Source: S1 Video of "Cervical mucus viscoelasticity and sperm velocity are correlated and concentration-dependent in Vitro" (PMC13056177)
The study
The authors collect cervical mucus from female rhesus macaques (Macaca mulatta) at necropsy, dilute it serially in buffer, and measure its viscoelasticity by tracking 1 µm beads. In parallel aliquots they add washed macaque sperm and measure their swimming velocity with a slightly modified version of the same tracking program.

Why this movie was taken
It is an example of the sperm tracking. Sperm were labelled with Hoechst 33342, a DNA dye (bright grey-white on black; the program identifies sperm heads), and placed in mucus in a sealed Parafilm-and-coverslip chamber on an inverted microscope. Red dots are annotations marking successfully tracked sperm. Single panel; the axis numbers carry no unit and are probably camera pixels. The methods state 5 s recordings at 20 frames per second, which fits the 100 frames here; no clock is printed. The animal, the mucus dilution and the physical scale are not given.

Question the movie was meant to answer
Can individual sperm in cervical mucus be detected and followed over time by the tracking program, and how do they move?

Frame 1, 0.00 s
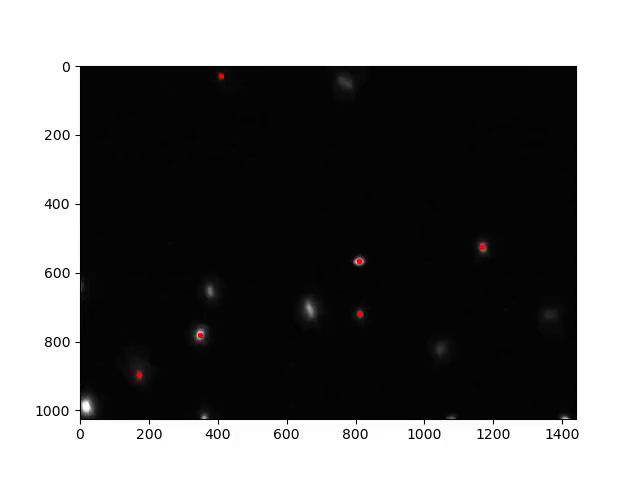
Each Hoechst-stained spot is the nucleus of a rhesus sperm, its DNA packed into a flattened head. The flagellum carries no dye, so its beat must be inferred from how the head moves. In mammalian sperm generally, dynein motors slide the axoneme's microtubules against one another, and the resulting bending waves push the cell forward. Cervical mucus is a hydrated mesh of gel-forming mucins, chiefly MUC5B in other work. Its hydration and viscoelasticity change with ovarian hormones, so it admits sperm most readily around ovulation. The experiment asks how well sperm swim through mucus of measured, dilution-adjusted stiffness.

Here the sperm are sparse and separate, about sixteen heads with no obvious clumps, so neighbours probably hinder one another little. They lie at several depths in the mucus: some nuclei are compact and sharp, others broad and dim because they are out of focus. The program has marked six, including some very faint ones, and leaves several blurred cells and those cut by the field edge unmarked. Some heads look elongated, which could reflect the paddle-shaped head seen at an angle or movement during the exposure. A single frame cannot separate swimming sperm from trapped or dead ones, because Hoechst 33342 enters live cells too.

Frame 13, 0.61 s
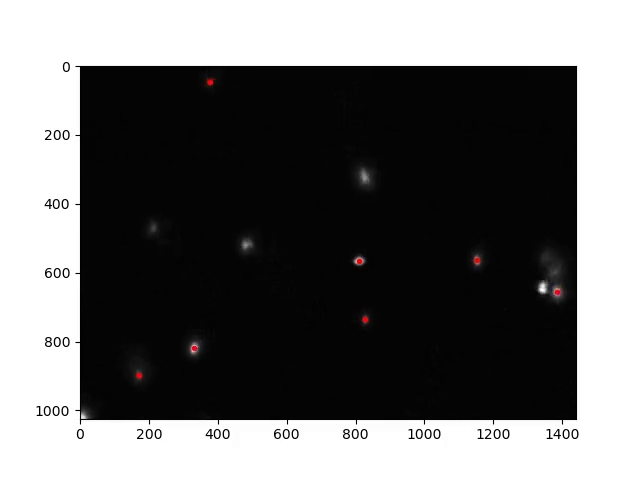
The sperm fall into distinct motility states. At least four unmarked cells swim fast in different directions: two cross the left half on roughly parallel paths, and two head the other way, one leaving the field. Their heads brighten, fade and change shape from moment to moment, probably because the flagellar beat rolls and swings the flat head through focus. Four marked sperm creep at about a sixth of that speed or less, and two stay put, perhaps dead or stuck to the mucus or glass. The still cells and differing directions argue against drift of the whole sample. A fifth slow cell, bright but unmarked, slides out at a lower corner with nearly the same velocity as the two quickest creepers. Three cells moving alike suggest slow local flow, though weak beating remains possible.

Several sperm converge near one side edge. The marker there has probably passed from a fast swimmer to a neighbour. The persistent tracks so far belong to slow or still cells, so this stretch under-represents the fastest sperm.

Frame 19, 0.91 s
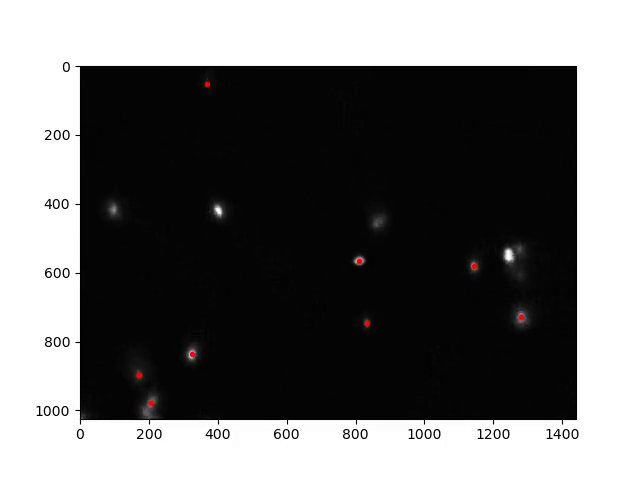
The fast sperm keep swimming progressively, each holding its heading while the flagellum swings its head from side to side. One unmarked swimmer zigzags as it advances, and another alternately sharpens and blurs. Both fit a head yawing and rolling with each beat, but 20 frames per second is probably too slow to read the beat frequency. These swings lengthen the path without adding progress, so frame-to-frame speed would exceed net speed.

The earlier bias toward slow cells now weakens: a marker follows a fast sperm through most of this interval as it leaves the crowded side, at about the same speed as the unmarked swimmers. Its bright neighbour diverges from it, so the two move independently. Another sperm enters at the lower edge and is marked almost at once, with a blurred patch beside it that may be a second cell.

The still cells remain in place and the creepers keep creeping, two still nearly in parallel, leaving local flow possible.

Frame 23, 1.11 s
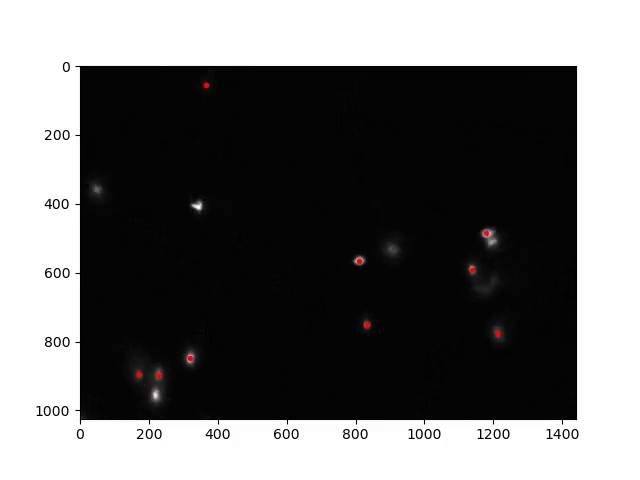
The blurred patch at the lower edge proves to be a second sperm. It follows the first inward on nearly the same course, more slowly, with a side-to-side swing and a nucleus that sharpens, dims and sharpens again. The shared route may be chance; an easier path through the mucin mesh is only a guess.

The other fast sperm advance on separate headings. In one, the nucleus briefly smears into an arc, probably because the flagellum swings the head within a single exposure. Another nucleus flashes into focus beside a creeper, then only dim shapes remain, so its path is uncertain.

The program now marks three fast swimmers, including the bright neighbour it had missed, weakening the slow-cell bias further.

The two quicker creepers still shift by nearly the same amount in the same direction, and the other two inch roughly that way. This favours local flow carrying weak or immotile cells, with the still ones perhaps anchored.

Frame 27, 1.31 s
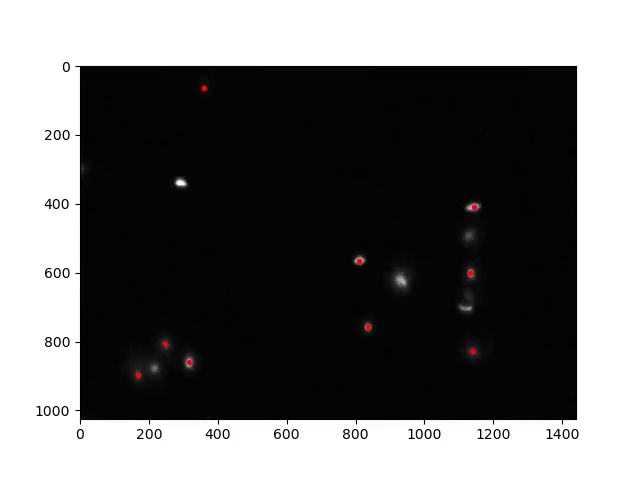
The swimming sperm keep up similar net speeds on different headings, so their own flagella rather than bulk flow drive them. Cells moving with and against the creepers' drift cover comparable ground, about seven or eight times what the creepers cover. All four creepers now shift by similar amounts in roughly the same direction while the two still cells hold, strengthening the case for slow local flow past anchored cells.

The brightest swimmer on the far side from the crowd swings wide and back while advancing, its nucleus bending into a hook midway, probably from a strong yaw within one exposure. It stays unmarked despite being bright, perhaps because such jumps defeat the frame-to-frame linking.

On the crowded side, a dimmer sperm separates from behind the marked swimmer. The dim shapes beside the creeper now resolve into at least one swimmer moving off, possibly two overlapping at different depths. The lower-edge pair also spreads apart as the leader outpaces its follower, which argues against physical attachment.

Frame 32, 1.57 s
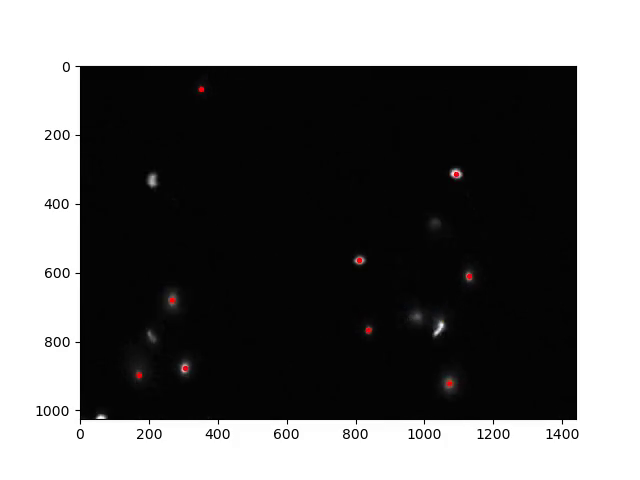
The fast sperm differ in how efficiently their flagella turn movement into progress. The unmarked bright swimmer away from the crowd swings back and forth so strongly that its head travels about twice its net advance. The three marked swimmers run smoothly and gain more ground. Tracking therefore seems to favour compact heads on regular paths, so any bias may now be against wide yaw or blur rather than speed itself.

On the crowded side, the unmarked sperm that emerged beside the creeper alternates between a compact spot, an arc and a slanted streak, probably because the beat yaws and rolls the flat head during exposures. A fainter nucleus trails close behind it, so two sperm probably travel together at different depths. They converge on a broad, dim swimmer that came from the upper edge, without visible contact. The dimmer sperm keeps diverging from its marked neighbour and fades, probably swimming out of focus.

Two cells remain still. One creeper shifts about twice as far as the others, and their directions agree only loosely, which weakens a uniform-flow explanation; uneven flow or weak swimming remains possible. Another sperm enters at the lower edge.

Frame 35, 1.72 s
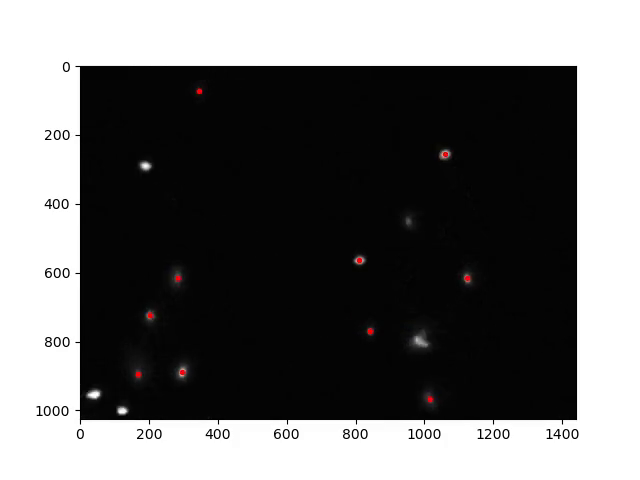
The fast sperm keep swimming at similar net speeds, and several of them now overlap on the crowded side. The streaked sperm dims, smears and sharpens as it comes in from the side with its faint companion, while the broad, dim one advances. Three nuclei can briefly be told apart before they form a single irregular blur. They may touch or simply pass at different depths. None has visibly stopped, but individual paths are unresolved here. Nearby, the dimmer sperm thought to be fading briefly sharpens while progressing, so it has not left the focal region steadily.

The lower-edge follower gains a marker while its head swings out and back, although its net advance nearly matches the leader's. This weakens the idea that yaw alone defeats tracking. The brightest swimmer on that side still loops widely and stays unmarked, as do two bright sperm entering at the nearby corner. The program may reject large, bright spots or need more frames to link them.

Two cells hold still and the creepers inch along as before, still with loosely matching directions.

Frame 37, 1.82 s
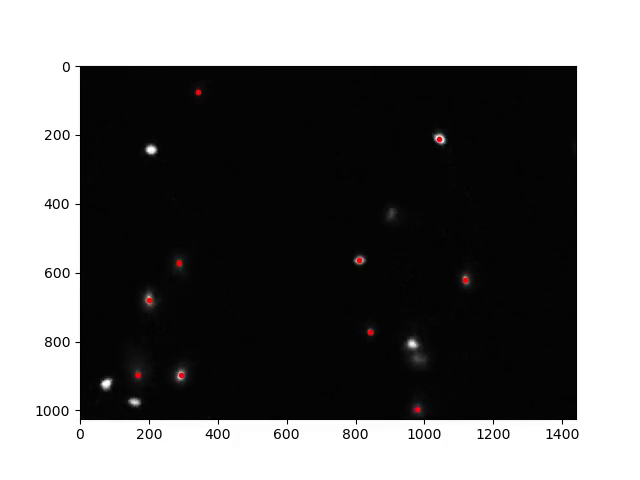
The overlapping sperm swim past each other rather than sticking. Their nuclei first merge into one bright, elongated blur, then resolve into a compact bright head and a broad dim one on separating paths. The difference in sharpness suggests they crossed at different depths, although a brief touch cannot be excluded. Each departing head resembles in sharpness and heading one that came in, so they probably crossed rather than rebounded, but none was marked through the crossing. The faint companion is not separately visible here.

The other fast sperm cover similar net distances on different headings, including the dim, out-of-focus cell, so poor focus does not mean weak swimming. The bright sperm that had been looping now turns most of its path into progress, with one sideways swing. Its apparent efficiency probably depends on where in the beat the camera samples it.

One of the two bright corner sperm zigzags while the other runs almost straight, yet both stay unmarked, so wide yaw alone cannot explain missed tracks. Two of the creepers still inch along, while the other two barely move.

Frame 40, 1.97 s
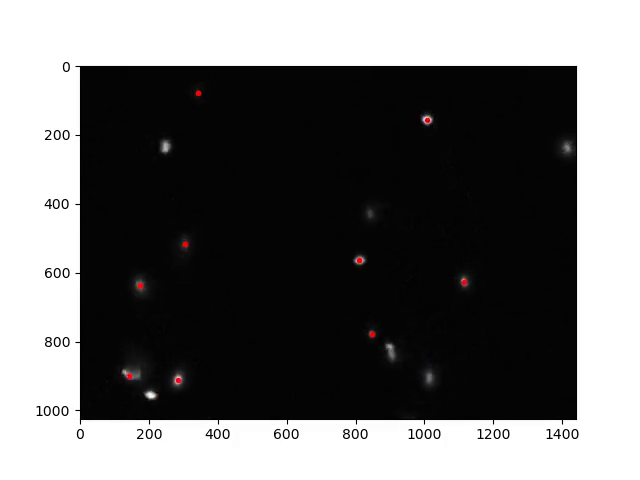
A fast sperm swims up to one of the two still cells, and their nuclei merge into a broad, uneven smear. They may be touching or overlapping at different depths, so it is too early to say whether the swimmer is blocked or has disturbed its neighbour. The still cell held its place until then, so its marker's sudden jump toward the newcomer is probably a detection error from the merged nuclei. It would add false speed to an immotile cell.

The two sperm that crossed keep separating, each covering about as much ground as the straight-swimming marked cell. This strengthens the view that they passed freely rather than sticking. One nucleus smears into a bent streak as it advances, fitting continued yaw.

The bright looping sperm again swings widely, ending with less net progress than the straighter swimmers and supporting the earlier idea that its efficiency varies with sampling. A marked swimmer leaves across the lower edge as another sperm enters on the crowded side. The creepers still inch in loosely similar directions.

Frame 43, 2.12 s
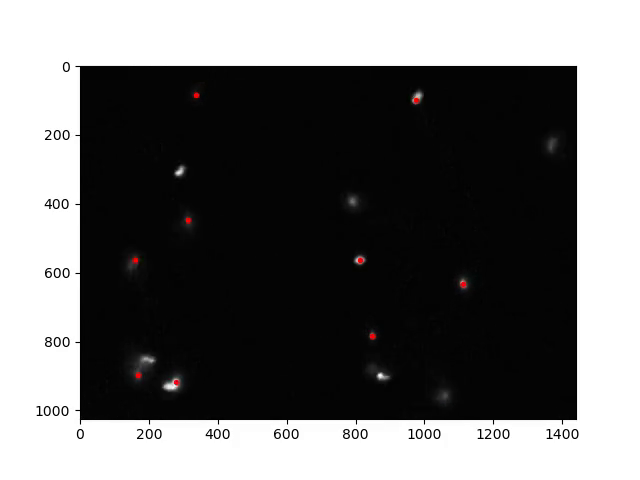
The fast sperm at the still cell swims past it without being trapped. Their nuclei merge, then separate into an irregular streak moving deeper into the field and a fainter spot where the still cell had been. The marker returns to nearly its old position, supporting the earlier reading of its jump as a detection error. The still cell shows no lasting shift, so it is probably anchored and the two may have crossed at different depths, although a light touch remains possible.

A second bright swimmer now reaches the nearby creeper and their nuclei join. Its last step is about as long as the earlier ones, so it has not been visibly blocked.

Elsewhere, most swimmers hold similar net speeds. The bright looping sperm has turned round: it again swings aside and back, but gains slightly more ground than the straight swimmers on a course nearly opposite to its earlier one. On the crowded side, a faint nucleus reappears just ahead of the bright one that had been swimming with it, so that pair was indeed two cells. The newcomer there zigzags so much that it nets only about half its path. The four creepers still shift slowly in loosely similar directions, leaving slow flow or weak swimming possible.

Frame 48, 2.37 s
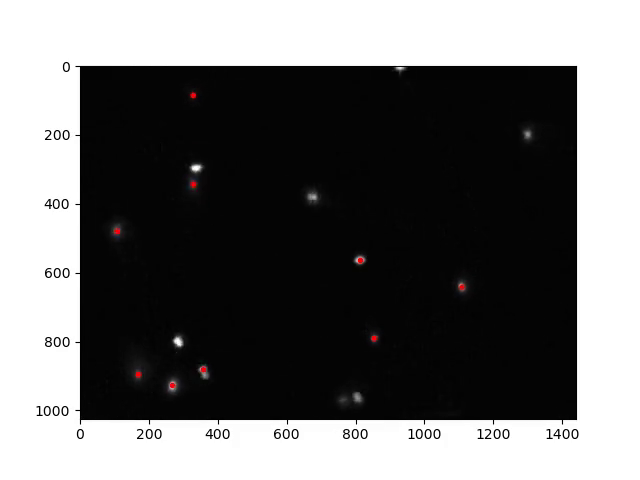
The sperm that had merged with a creeper swims on unhindered, drawing clear within about a tenth of a second. It then covers about as much ground as the swimmer that passed the still cell, which shows no lasting shift. This second free passage makes capture by slow cells unlikely, although a glancing touch remains possible. The departing sperm is then tracked separately.

The bright looping sperm swings away, then doubles back, netting only about a third of its path. Its flagellum may be bending strongly or asymmetrically. In mammalian sperm generally, hyperactivated beating can look like this, but one short turn does not establish it. The marker catches it only briefly at the turn, whereas a fainter swimmer nearby runs smoothly and stays marked.

At the lower side, two unmarked sperm head the same way, one zigzagging and the other straighter and faster. One creeper moves almost purely sideways while the others take differing slants toward the lower edge, weakening uniform flow as their cause.

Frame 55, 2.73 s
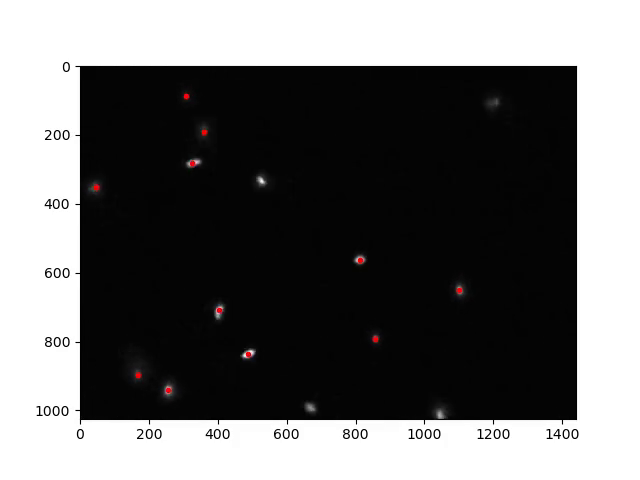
The bright looping sperm now turns almost in place: its head circles back close to where it began, netting about a tenth of its path. That path is still about as long as the straight swimmers', so the flagellum has not stalled; it is probably bending strongly to one side. The same cell crossed the field at nearly normal net speed during the first second, so this loss of progress is acquired rather than constant. The repeat turn makes hyperactivated-like beating more plausible, though a flagellar defect or a snag in the mucus could do the same. In mouse sperm, cells that stop rolling swim in circles, and tethered ones spin [PMC4354980]. The marked fainter sperm swims straight through this loop and beyond it. Its marker jumps to the bright cell, then returns after the nuclei overlap, which could splice two tracks.

Elsewhere, the fast sperm hold similar net speeds on several headings. The two bright corner swimmers begin to diverge, and both end up marked. The lower-edge zigzagger nets about two-thirds of its path, while its dim companion leaves and another sperm enters.

Two cells hold still. The creepers drift in differing directions, one barely moving, further weakening uniform flow.

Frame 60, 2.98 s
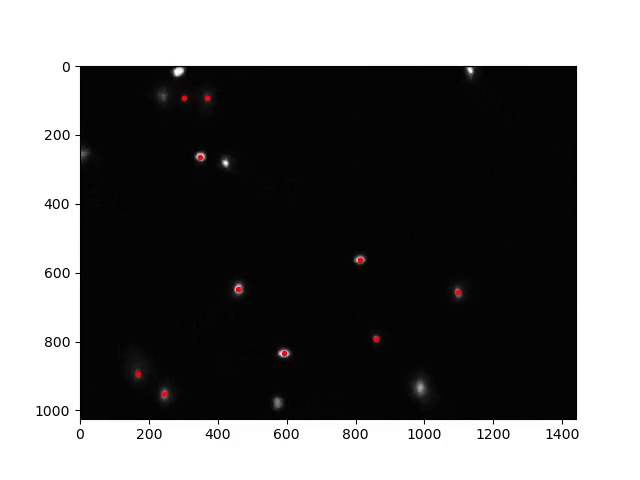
The looping sperm again spends most of its beat going nowhere: its head swings up, across and back, netting about a quarter of its path. A third poor stretch points to something lasting in this cell, such as a strong or asymmetric beat, though a snagged tail remains possible. Its marker now stays on throughout, so strong turning need not break a track. Another bright sperm swims almost straight toward it at full speed, so general resistance in this patch of mucus is an unlikely cause.

The faint marked sperm runs straight past a creeper at similar speed. The two bright corner swimmers now diverge strongly; the one that zigzags nets about four-fifths of its path, the other nearly all. Two sperm enter close together at the upper edge, about 0.15 s apart, perhaps by chance, while another loses its marker at the side edge.

The still cells hold. Three creepers inch in loosely the same direction, one faster, and the fourth barely moves, so flow versus weak beating stays unresolved.

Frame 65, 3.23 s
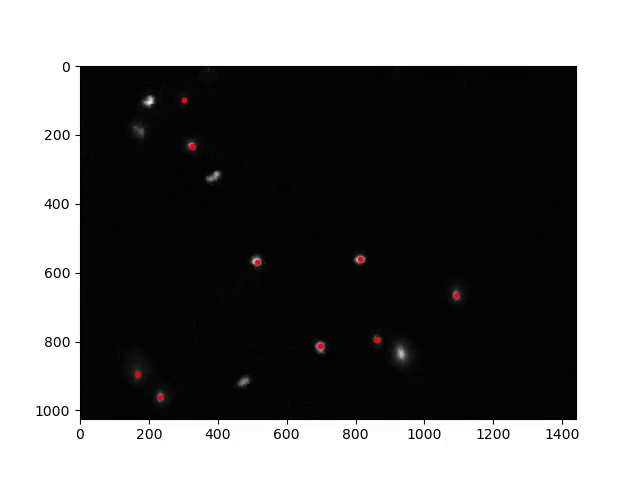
The looping sperm and the straight swimmer approaching it pass close together, and both keep moving. The straight one loses no speed and covers nearly its whole path as progress. The brighter cell swings down, back up and down again, netting about two-fifths of its path. Two such different outcomes in the same patch of mucus strengthen the case for a beat peculiar to that cell, though its tail could still be snagged.

Their nuclei briefly merge, and the marker apparently switches from the looper to the straight swimmer. That would splice two sperm into one track with a turn neither made, and it qualifies the earlier note that the looper could be followed.

The two upper-edge entrants advance together at similar speed and spacing, perhaps by chance. The dim, out-of-focus swimmer near the lower side keeps pace with the sharper cells, while the two bright corner swimmers keep diverging. The faint marked sperm and two others leave. The still cells hold, and the creepers inch on unevenly.

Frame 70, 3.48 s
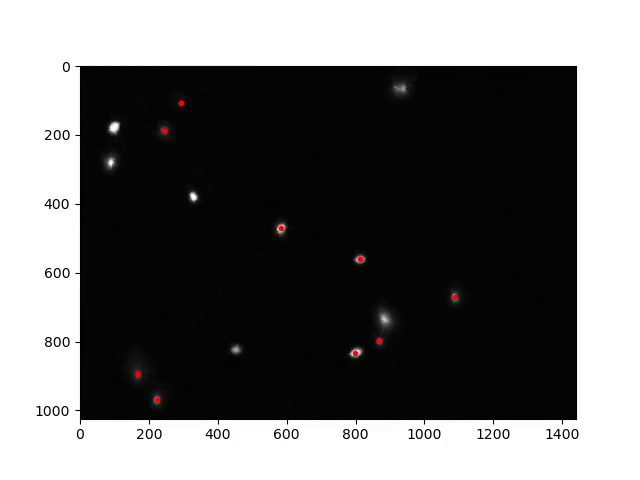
The looping sperm makes its best recent progress, netting about three-fifths of its path. Its head jumps sideways, hovers for about 0.15 s, then moves off. Since it now leaves that spot, a lastingly snagged tail becomes less likely, and an intermittently strong or asymmetric beat fits better. The straight swimmer it met pulls away smoothly, and its marker stays with it.

The leading sperm of the pair from the upper edge alternates between dim and bright at almost every frame, probably because each beat rolls its flat head. That pattern would fit roughly 10 Hz, but at 20 frames per second a faster rhythm could look the same. Both cells advance about equally far and stay unmarked.

The dim swimmer passes close beside a creeper at undiminished speed, another passage without capture. A lower sperm zigzags, netting about half its path, while the two diverging marked swimmers progress almost straight. Another sperm enters at the upper edge. The still cells hold; three creepers inch one way and the fourth diverges, again arguing against uniform flow.

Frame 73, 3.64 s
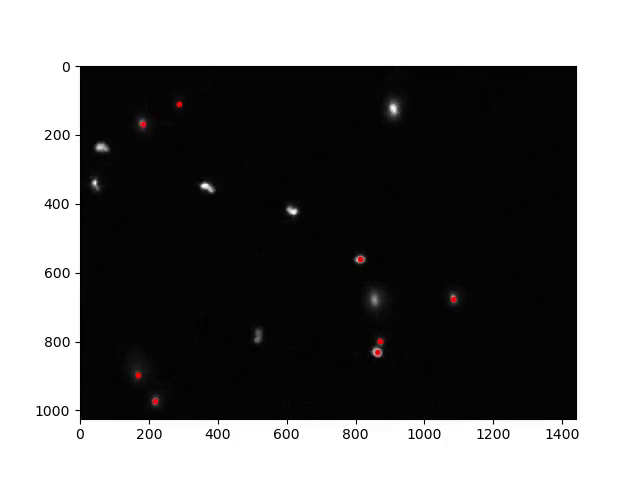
Swimming sperm keep similar net speeds, but wide head swings cost some of them much of their path. The former looper's head goes to one side, back and to the first side again in successive frames while it advances, netting about two-fifths of its path. The lower zigzagger swings similarly and nets about three-fifths. The looper now resembles a wide but alternating beat rather than a one-sided turn, so this stretch gives little support for hyperactivation. The marked straight swimmer that passed it earlier still runs almost straight.

By the end several nuclei look hooked or two-lobed, probably because a swinging head lingers at its turning points during one exposure. The marked fast sperm beside a creeper stays compact, which argues against camera shake. One corner swimmer loses its marker as its nucleus splits into two lobes. The other passes close to the creeper without stopping, and their markers stay distinct.

The upper-edge pair and the newer entrant progress steadily; the creepers barely shift.

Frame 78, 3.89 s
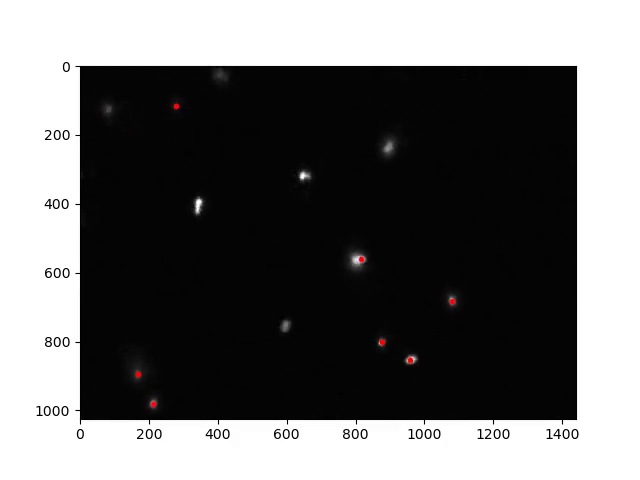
Two sperm now spend much of their beat on sideways motion, so wide swinging is not peculiar to the former looper, as an earlier note suggested. The looper's head smears into an arc, then swings to one side, across and back, netting about a third of its path. The lower zigzagger lurches back and forth and nets a little over a third. Their head paths are nearly twice as long as those of the straight swimmers, yet they gain less ground, so frame-to-frame speed would rank them fastest and net speed slowest. A wide, alternating beat probably explains both.

A broad, dim swimmer reaches a compact still cell and their nuclei overlap. The focus difference suggests separate depths, but passage is not yet shown. The upper swimmer alternates bright and dim, consistent with rolling, while a neighbour stays bright, which argues against lamp flicker.

One sperm loses its marker as it dims yet swims on. Two leave side by side, and another enters at the upper edge. Three creepers still drift roughly together; the fourth diverges.

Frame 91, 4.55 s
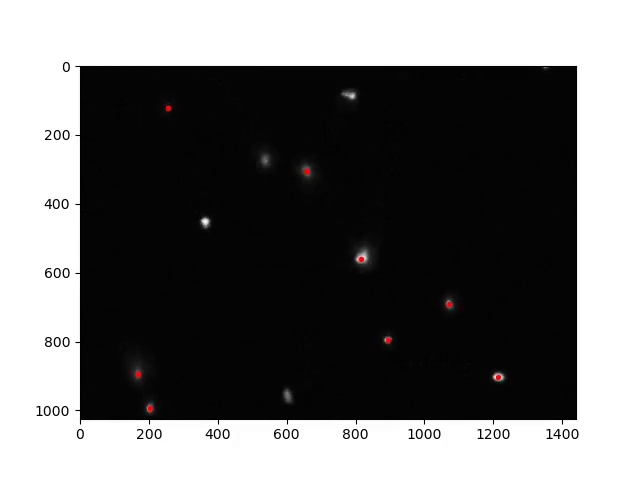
The broad, dim sperm swims free of the still cell, which neither moves nor loses focus, so the overlap noted earlier was a passage, probably at different depths. The program follows the swimmer smoothly despite its blur. A second out-of-focus sperm then swims in from another direction at about the same net speed and overlaps the same still cell by the end, so its passage is not yet shown.

Wide beating costs some sperm far more than others. The former looper swings back and forth and smears into arcs, advancing only about a sixth as far as the straight swimmers. Its repeated failure fits a persistently abnormal or hyperactivated-like beat, although a tail snag is possible again. The lower zigzagger turns onto a new heading while its head still switches sides in most frames, netting only about two-fifths of its path. It nevertheless gains about two-thirds as much ground as the straight swimmers, so its wide beat persists but still propels it.

Three creepers still inch toward the same side. The fourth turns at about 4.1 s and quickens, ending almost opposite to them. One shared flow cannot explain that; uneven flow or weak swimming of its own could.

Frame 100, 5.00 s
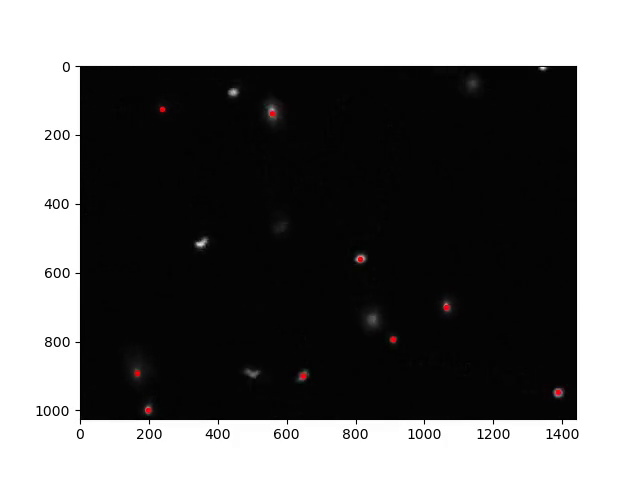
The second blurred sperm swims free of the still cell, which again stays put, so this too was a passage, probably at another depth. It nets about as much ground as the straight swimmers on other headings, repeating that neither blur nor a slow neighbour means reduced swimming.

The former looper still swings from side to side, advancing about a third as far as they do, better than before. A lasting snag is again less likely than an intermittently inefficient beat. The lower zigzagger swims one way, then hooks back, netting about two-fifths of its path. A dim sperm flickers while progressing steadily, consistent with rolling.

The two quickest early creepers now drift at only about a third of their starting speed. The one that turned keeps moving against the others and outpaces those two, so a single fading flow cannot account for all four; uneven flow or weak beating remains unresolved.

By the end, many sperm have been detected, and smooth runs followed. A newcomer is marked soon after entering, but wide beaters often go unmarked, so measured velocities probably depend on which cells are tracked.

